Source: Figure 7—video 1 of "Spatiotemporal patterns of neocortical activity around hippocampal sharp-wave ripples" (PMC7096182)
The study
The authors image the dorsal neocortex of mice, asleep or under urethane, while recording from hippocampal CA1 with an electrode, to relate cortical activity to hippocampal sharp-wave ripples (SWRs, brief fast oscillations).

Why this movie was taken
It compares cortical activity around single/isolated SWRs (left) and bundles of two or more SWRs in close succession (right). Top: the exposed right hemisphere of a urethane-anaesthetised mouse (C57BL/6J in the methods) stained with voltage-sensitive dye RH-1691, imaged at 100 Hz. Each frame is an average over many SWRs, not one event. Colour is mean z-scored ΔF/F0, -0.4 (black/blue) to 0.9 (red); higher means more depolarised. Arrows: P posterior, L lateral; the white dot is probably bregma, as in the paper's figures. Bottom: mean hippocampal LFP spectrograms, 80-180 Hz, -30 to -17 dB; the magenta vertical line appears to be the time cursor. Time runs from -0.75 to 0.75 s; 0 is the SWR centre (for bundles, apparently the first ripple). Scale bar 1 mm.

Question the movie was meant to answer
Does cortical activity around single and bundled SWRs differ in timing, strength, duration or location, and if so how?

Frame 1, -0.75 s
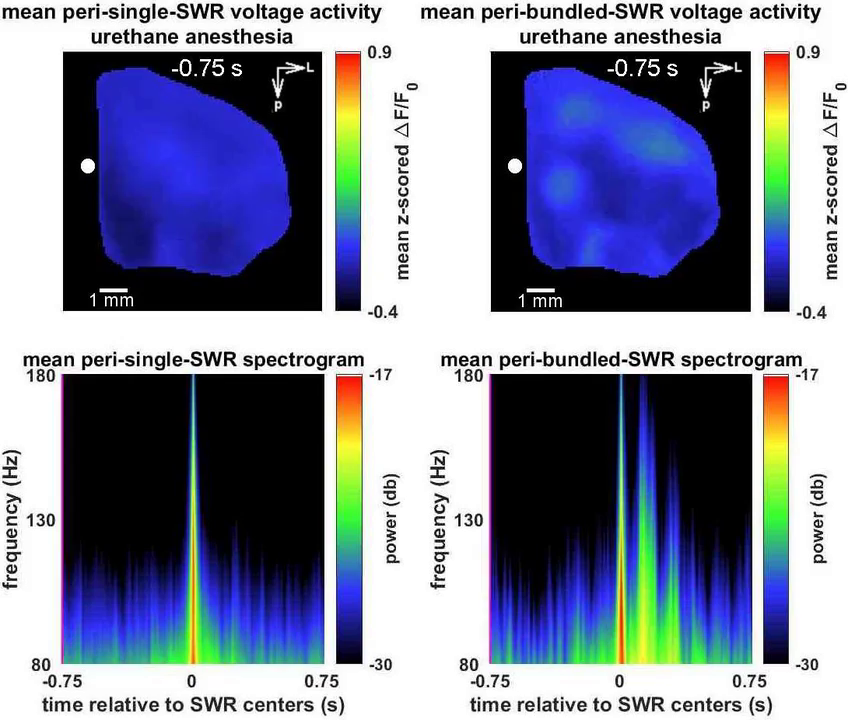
The dorsal neocortex and hippocampal CA1 are two ends of a dialogue thought to support memory consolidation. From other work, synchronous CA3 bursts excite CA1 pyramidal cells, and local inhibitory interneurons help pace their firing into a ripple. Cortical input can bias when ripples occur, and hippocampal output can in turn reach cortex, notably through retrosplenial areas near the posterior midline. Under urethane, cortical neurons swing between depolarised up states and silent, hyperpolarised down states. RH-1691 sits in membranes and reports mainly subthreshold potential summed over superficial cells and their processes. The experiment asks whether cortex behaves differently when CA1 fires one ripple or several: the spectrograms show one sharp burst at 0 for singles, but further, broader bursts near 0.13 and 0.3 s for bundles, smeared probably because intervals vary between events.

Now, 0.75 s before the ripple, cortex is mostly slightly below its mean in both averages, as expected if up and down states are not yet aligned to it. Before singles it is nearly uniform, lowest posteromedially. Before bundles, weakly less negative patches sit anteromedially, anterolaterally, medially near bregma and at the posterior edge. These could be early regional depolarisation, or residual fluctuation if fewer bundles were averaged.

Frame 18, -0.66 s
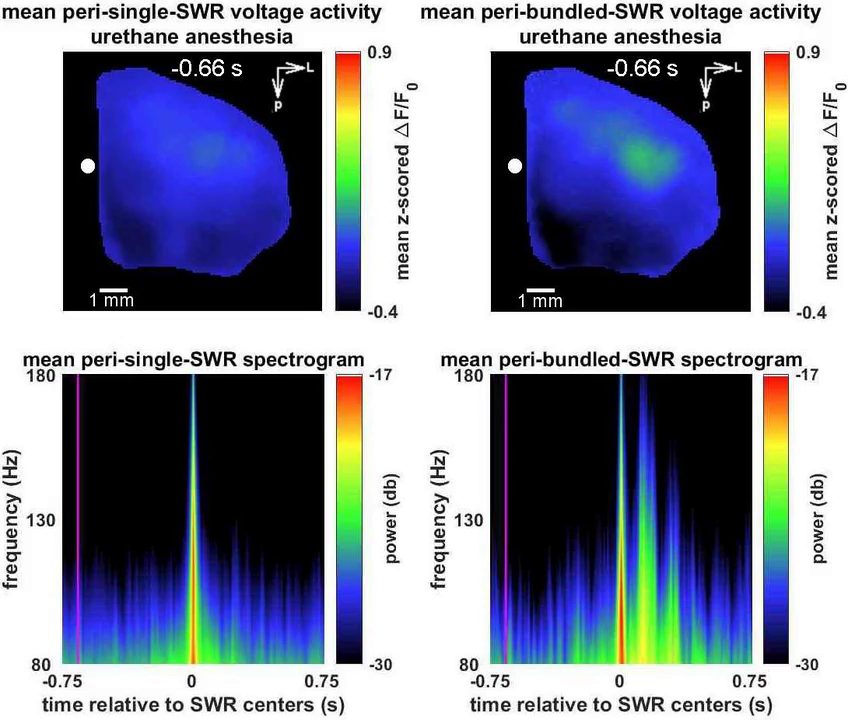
Lateral cortex is starting to depolarise more than half a second before the ripple, while posteromedial cortex moves the other way. Before bundles, the anterolateral patch grows steadily and its peak edges posteriorly, from about the mean to roughly 0.13. The medial and posterior-edge patches fade, and the posteromedial corner, probably including retrosplenial cortex, sinks to the display floor of -0.4. Before singles, a similar lateral region climbs by about as much over the whole interval, but from a lower start, so it only just reaches its mean; posteromedial cortex is again lowest.

The lateral site is probably somatosensory cortex, where up states may be starting, sustained by recurrent excitation and thalamic input, while posteromedial networks are more often in down states. Because the patch persists and recurs in both averages, early regional depolarisation now looks likelier than residual fluctuation there; the patches that faded remain ambiguous. The two conditions run nearly in parallel so far, with bundles reaching higher, but a smaller sample or tighter alignment across events could also raise their average. The timing fits cortex biasing CA1, without showing that it does.

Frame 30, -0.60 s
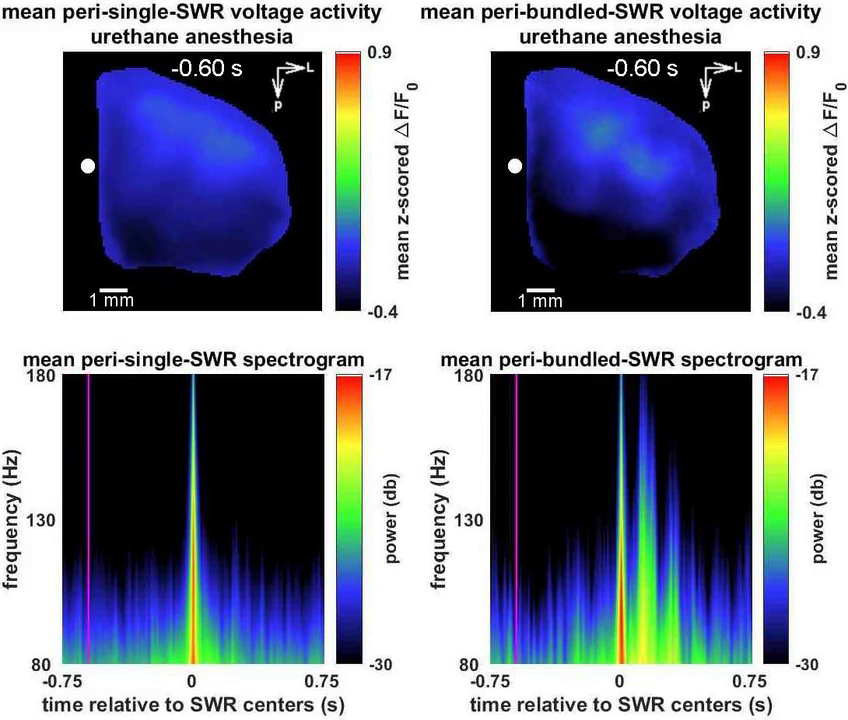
Before bundles, posterior cortex is sinking into a shared hyperpolarised phase while the lateral depolarisation dies away. The low zone spreads from the posteromedial corner laterally across most of posterior cortex, probably retrosplenial and visual areas, and reaches the -0.4 floor of the scale, so its true depth is hidden. The likely basis is that down states, in which neurons lose recurrent synaptic drive, are becoming aligned across events.

The lateral patch falls from about 0.13 to near zero, while a second focus anteromedial to it, probably in forelimb somatosensory or motor cortex, emerges around -0.64 s and outlasts it. Activity may pass between connected areas, or the two sites may simply decay at different rates. My earlier reading of up states starting laterally needs softening: this depolarisation was transient and may be the tail of the previous up-down cycle.

Before singles, the same gradient develops a little later: anterior cortex stays near its mean while posterior cortex sinks to about -0.3 to -0.36, just short of the floor. The clearest difference is therefore how soon and how widely posterior cortex hyperpolarises, since about a sixth of the hemisphere is already at the floor before bundles.

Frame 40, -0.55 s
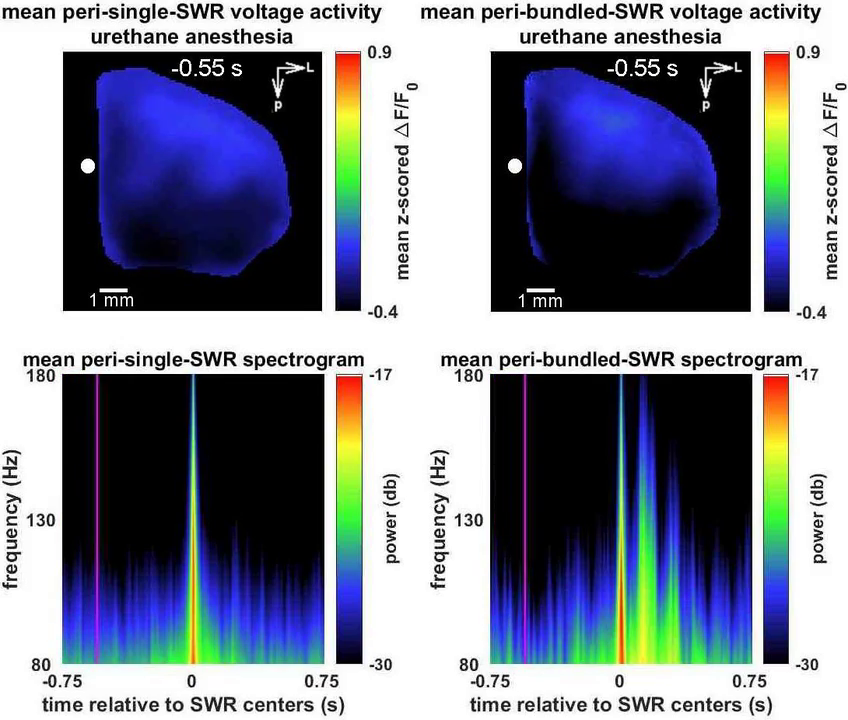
The dorsal cortex is moving further into a shared hyperpolarised phase, and the last anterior depolarisation is giving way. Before bundles, the lateral somatosensory focus goes first, merging into its surroundings by about -0.58 s, while the anteromedial focus shrinks to a faint patch near or below zero. The floor-level zone meanwhile advances anteriorly, through most of the posterior half and along the midline past bregma. Recurrent excitation is probably failing across more cortex in more of the averaged events. This could be a down state travelling posterior to anterior, or a graded hyperpolarisation deepening everywhere and crossing the display floor progressively.

Before singles, cortex now follows the same course: the anterior patches fade and posterior cortex darkens clearly, though less deeply and later. That strengthens my view of a common up-down cycle, with bundles differing in depth or alignment more than in location. CA1 shows no ripple-band burst here, so an average ripple is unlikely to be driving the decline.

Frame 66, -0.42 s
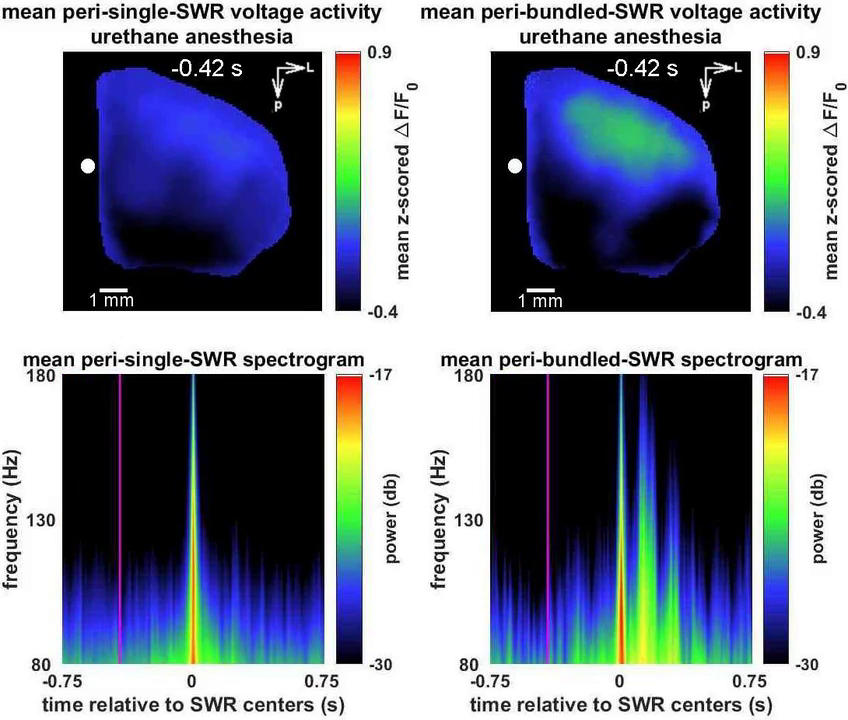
Before bundles, anterior cortex turns from decline to renewed depolarisation, probably as up states restart in sensorimotor networks. From about -0.51 s, activity extends from the surviving anteromedial focus into an oblique band reaching anterolaterally, climbs to roughly 0.2 by -0.44 s, then mainly broadens as its peak eases. Reciprocal motor-somatosensory connections, recurrent excitation and shared thalamic input could recruit these areas almost together.

Posterior cortex lags: it stays at the display floor until about -0.44 s, when a strip between its medial and lateral parts, perhaps in visual cortex, starts to recover, and the midline low zone retreats. This could be spread from anterior cortex or independent regional recovery.

Before singles, anterior cortex barely changes beyond a faint lateral rise, but posterior cortex also deepens to the display floor, across about 16% of the hemisphere near -0.48 s, before the zone starts to shrink toward the posterior edge. A strong posterior down state thus precedes both conditions, covering more than twice the area before bundles. My last note called the anterior activity the end of a shared decline; the remaining focus instead preceded a rebound seen clearly only before bundles. CA1 still shows no ripple burst, so this rebound precedes the aligned ripple.

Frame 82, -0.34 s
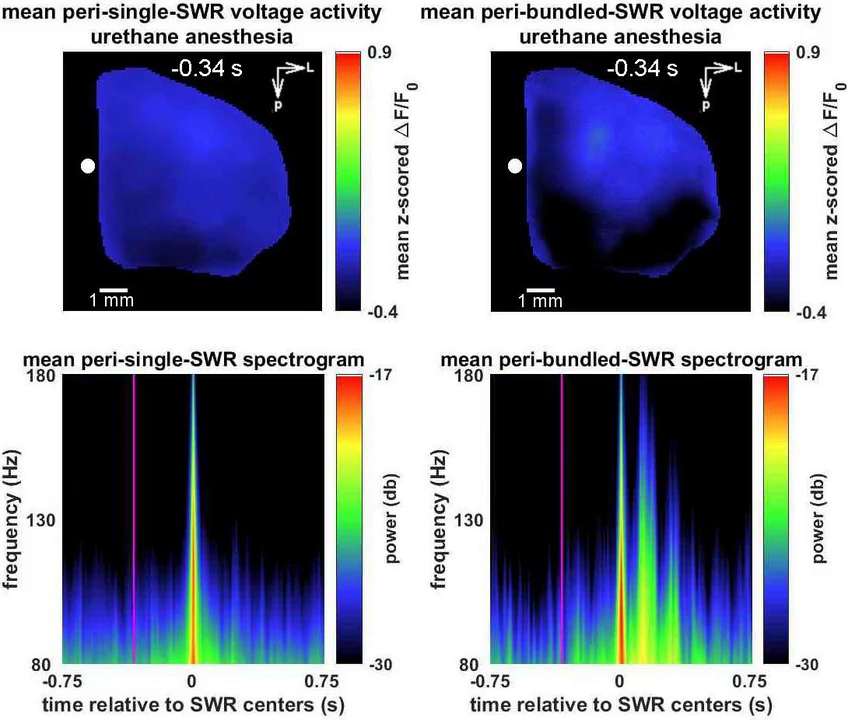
The anterior depolarisation before bundles collapses, so sensorimotor cortex gained no lasting up state from it. The oblique band weakens mainly between -0.40 and -0.36 s, its lateral somatosensory end fading sooner and an anteromedial focus, probably forelimb or motor cortex, lasting longest; by -0.34 s only a faint patch near or just below zero remains. The same site also outlasted its neighbours after the earlier pulse, which suggests local circuits that hold activity longer. My last note's "up states restart" was too strong: this was a second brief pulse, perhaps failed or poorly aligned up states, or fluctuation in a small average.

Posterior cortex before bundles remains at the display floor. The recovering strip between its low zones recedes as they join near the posterior edge, while anterior midline cortex also darkens. Before singles, posterior cortex instead lifts smoothly off the floor, although the posterior edge is still near -0.33, well below the rest of the hemisphere at about -0.1 to -0.25. Bundles therefore follow a longer or better-aligned posterior hyperpolarisation, still without a CA1 ripple burst.

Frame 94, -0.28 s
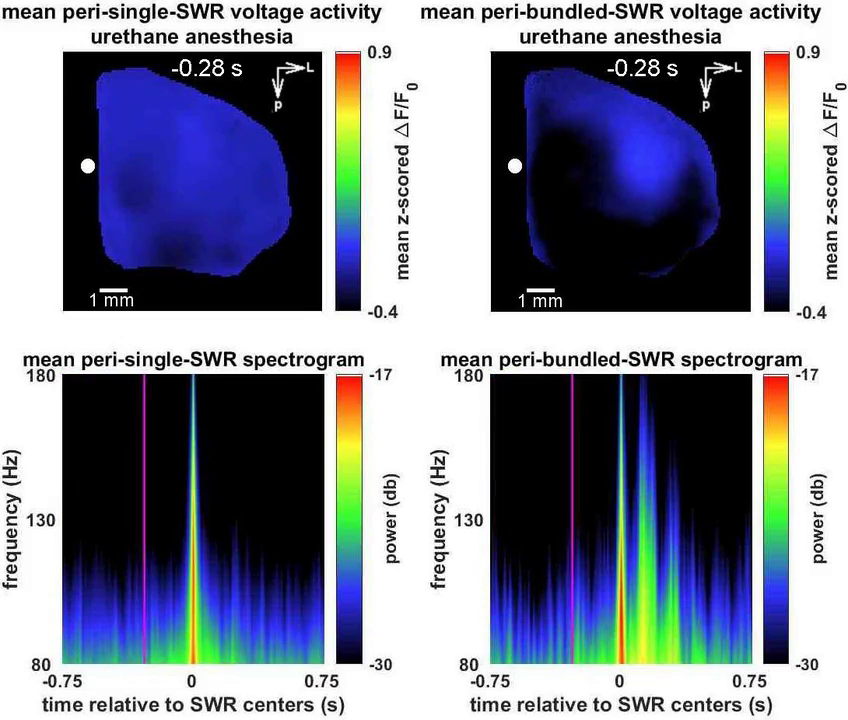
Before bundles, much of the dorsal cortex is entering its most widespread hyperpolarised phase so far, probably because down states are aligning across more events. The posterior recovering strip is lost by about -0.32 s, then the floor-level zone comes to cover nearly 40% of the hemisphere, reaching more than 1 mm in front of bregma. Near the midline its edge advances over some 60 ms, but about 2 mm from the midline it jumps nearly 2 mm within a single 10 ms step. That is too abrupt for a simple travelling front, so cortex around bregma was probably deepening in place and crossed the display floor almost together.

Lateral somatosensory cortex is the exception: from about -0.31 s it stands out as an island, holding steady just below its mean. Residual recurrent or thalamic drive may delay its down state, or a new up state may be starting there. Because the anteromedial site has now fallen below it, my suggestion that anteromedial circuits hold activity longer no longer holds generally.

Before singles, little changes: a small low behind bregma touches about -0.27, and the posterior edge stays near -0.32. A larger deactivation before bundled than single ripples has been reported from sleep (PMC9876570). CA1 has not yet produced the aligned ripple.

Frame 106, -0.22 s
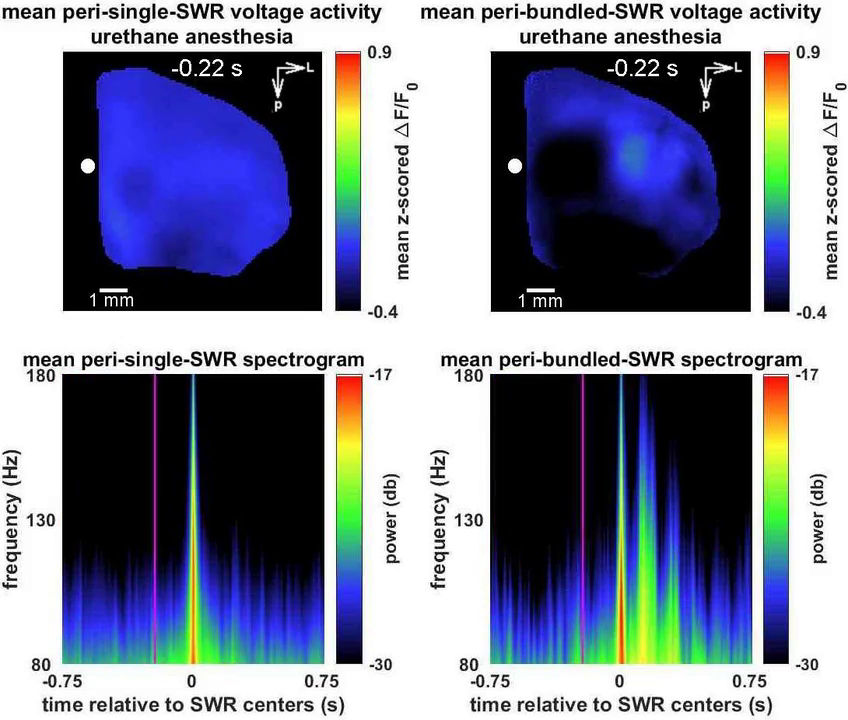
Before bundles, the cortex begins to leave its deepest hyperpolarised phase, led by lateral somatosensory cortex. The island there climbs to just about its mean by -0.22 s, its rise slowing, while neighbouring cortex recovers. This favours a new up state over residual drive from the last one, though the level is low and the two earlier pulses collapsed. Recovery extends through anterior cortex and posteriorly from the island, and by -0.22 s a bridge toward the midline divides the floor-level zone into one part near bregma and another in posterior, probably visual, cortex. Recurrent and horizontal excitation could be recruiting neighbours, or areas may be escaping their down states at different times.

Before singles, the rise is broader and starts from a shallower low, across central-lateral cortex and, late in the interval, along the posteromedial margin, probably retrosplenial cortex. Both conditions are therefore turning upward some 0.2 s before the aligned ripple, with bundles starting from a deeper, more regionally uneven low. This timing fits cortical recovery biasing CA1, but does not show it.

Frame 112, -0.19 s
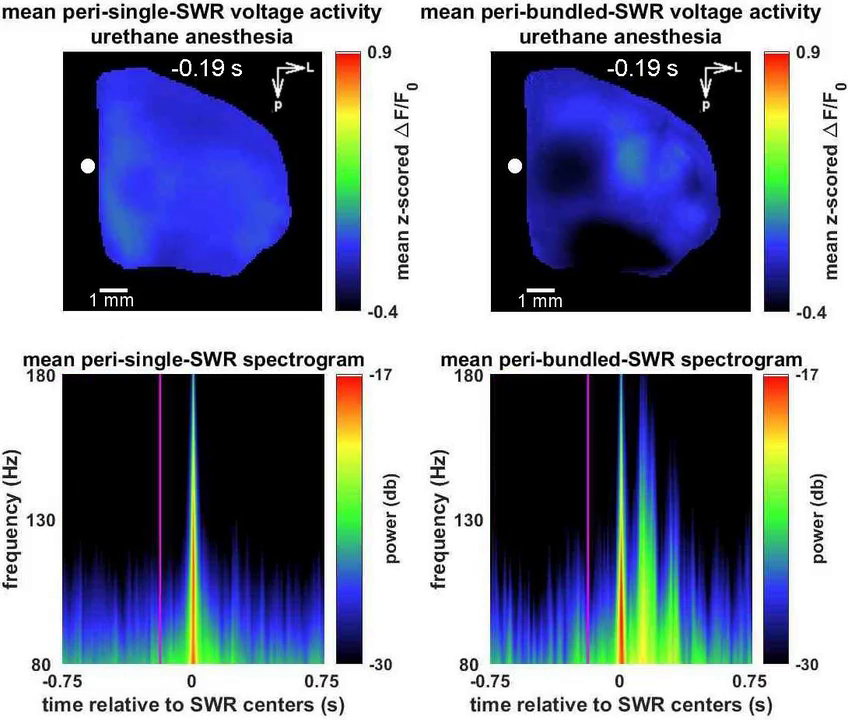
Before singles, the midline cortex is now depolarising ahead of most of the hemisphere. A strip beside the midline, probably retrosplenial cortex posteriorly and cingulate or secondary motor cortex anteriorly, rises steadily to just about its mean, with a weaker rise posterolaterally. From other work, retrosplenial cortex is closely linked with the hippocampus, so its up states may be among those best aligned to ripples.

Before bundles, the same midline belt is still below its mean and only climbing out of its low. The zone near bregma lifts off the floor, its centre fading in place as its edges retreat, while the posterior, probably visual, zone shrinks from its medial and lateral sides but keeps a floor-level core. The lateral somatosensory island holds just above its mean without expanding. That weakens my idea that it recruits its neighbours and favours areas leaving down states separately, perhaps with shared thalamic drive. The conditions now differ in location as well as depth, still about 0.2 s before the aligned ripple.

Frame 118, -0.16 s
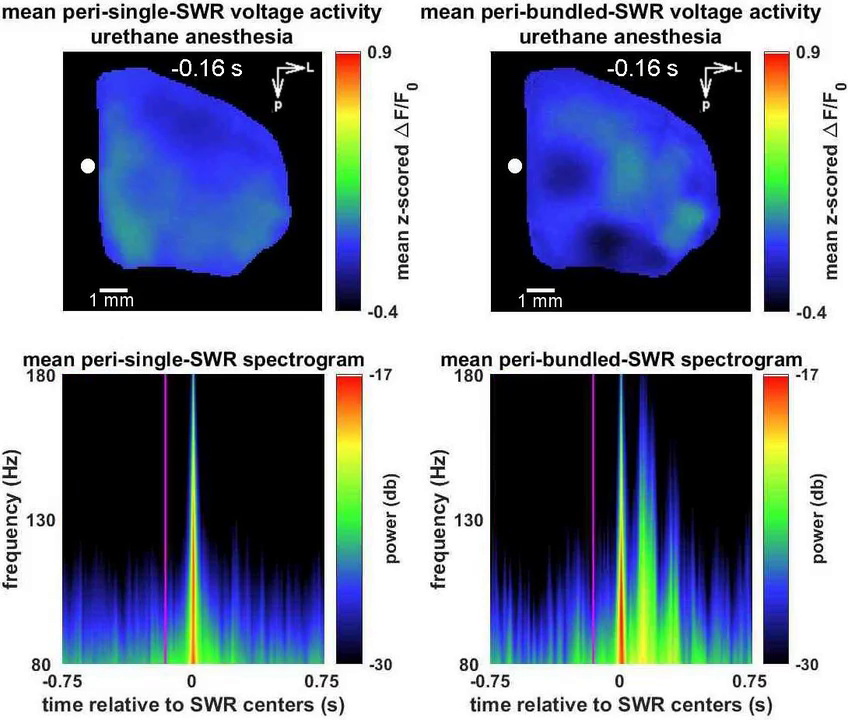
Before bundles, cortex is now leaving its low at several separate sites, as expected if local networks enter up states on their own schedules. A new focus at the posterolateral margin, probably auditory or temporal association cortex, rises from about -0.08 to 0.08 in some 30 ms, overtaking the lateral somatosensory island. Less depolarised cortex lies between them, so shared thalamic or long-range cortical drive seems likelier than simple local spread, though the average could hide a wave. The island also extends anteromedially, so its lack of expansion in my last note was temporary, and local recruitment may contribute after all. The low zones near bregma and in posterior cortex lift largely in place.

Before singles, the midline strip strengthens, especially in probable retrosplenial cortex, and a broad posterolateral rise joins it while anterior cortex dips slightly. Posterolateral depolarisation is thus common to both conditions, but early midline depolarisation still marks singles. CA1 has not yet produced the aligned ripple.

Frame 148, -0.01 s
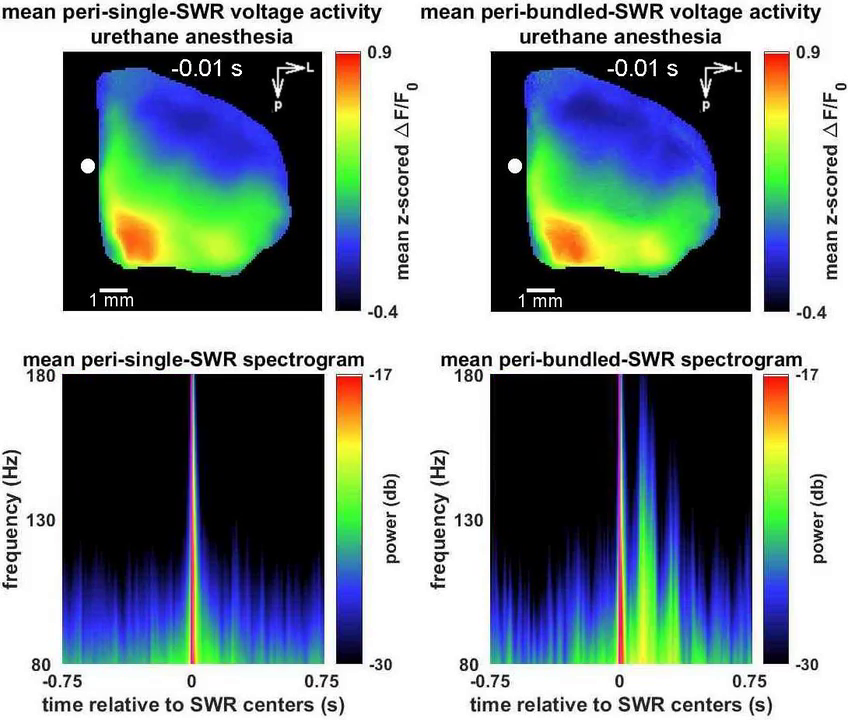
Posterior cortex has swung into a strong, shared up state as CA1 reaches its first ripple, and the two conditions have converged. Before bundles, the posterolateral focus leads until about -0.11 s, the posterior low zone fills by -0.09 s, and posteromedial cortex takes over by -0.06 s, climbing to roughly 0.8. Its peak lies about 2 mm from the midline by the scale bar, so it probably includes medial visual cortex beside the retrosplenial area. Before singles, the same region rises more smoothly to the same level. Starting lower, bundles climb faster and are slightly ahead at -0.04 s, perhaps because a deeper down state lets neurons restart more synchronously. Early midline depolarisation therefore marked a head start for singles, not a lasting difference in location.

A second focus, probably visual cortex, joins in both. Anterior sensorimotor cortex takes no part: before singles it simply stays near -0.18, while before bundles its brief recovery collapses from around or above its mean to about -0.2.

Because this rise starts more than 100 ms before the ripple peak, ripple output is unlikely to start it; cortex may bias CA1, or a shared input or CA1's pre-ripple build-up may drive both.

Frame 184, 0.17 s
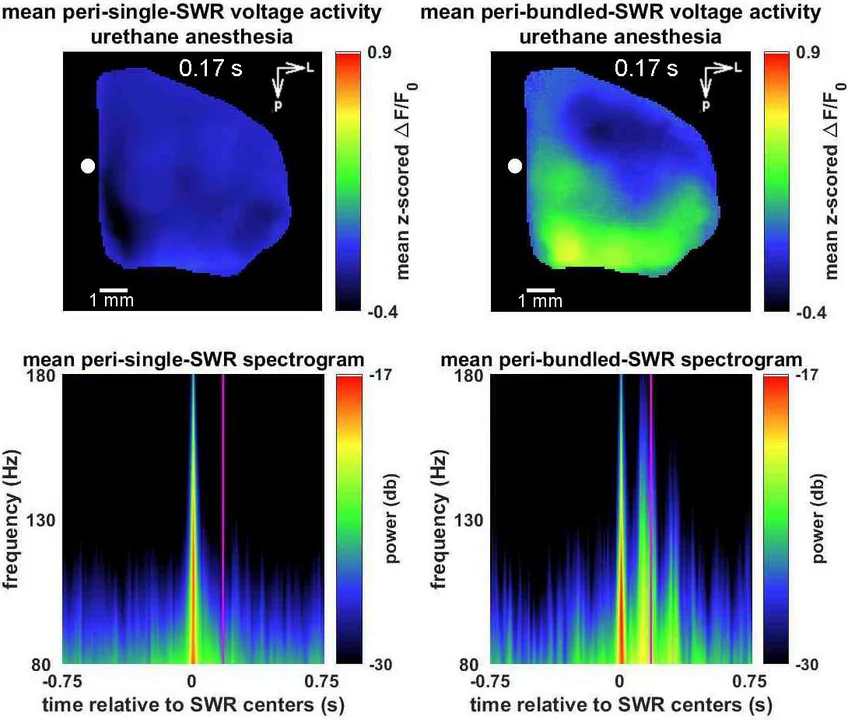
Posterior cortex now ends its up state after single ripples but holds it through a bundle, so the earlier convergence was brief. Around singles, posteromedial cortex peaks near 0.02-0.03 s, close to 0.9, then collapses mainly between 0.05 and 0.14 s. The midline falls first and the posterior edge last; by 0.17 s nearly the whole hemisphere is hyperpolarised, with the midline near the display floor. Synaptic depression, adaptation potassium currents and inhibition probably end recurrent firing there.

Around bundles, the same spot passes 0.9 at 0.04-0.06 s, so it peaks only slightly higher and later, but still sits near 0.5 at 0.17 s while anterior sensorimotor cortex stays low. The gap opens before the average second ripple near 0.13 s, which argues against that ripple starting it.

Other areas do show a second pulse. Lateral cortex, probably caudal somatosensory or parietal, re-brightens to about 0.15 near 0.06 s and fades. Cortex behind bregma and at the posterolateral margin then turns up from about 0.12 s, by roughly 0.04, while the same places fall steadily after singles. Medial visual cortex near the posterior edge holds a plateau. These later rises follow the average second ripple closely, so repeated CA1 output may re-excite these networks, or a shared rhythm may drive both. The signal carries little above 6 Hz, so pulses this close blur together.

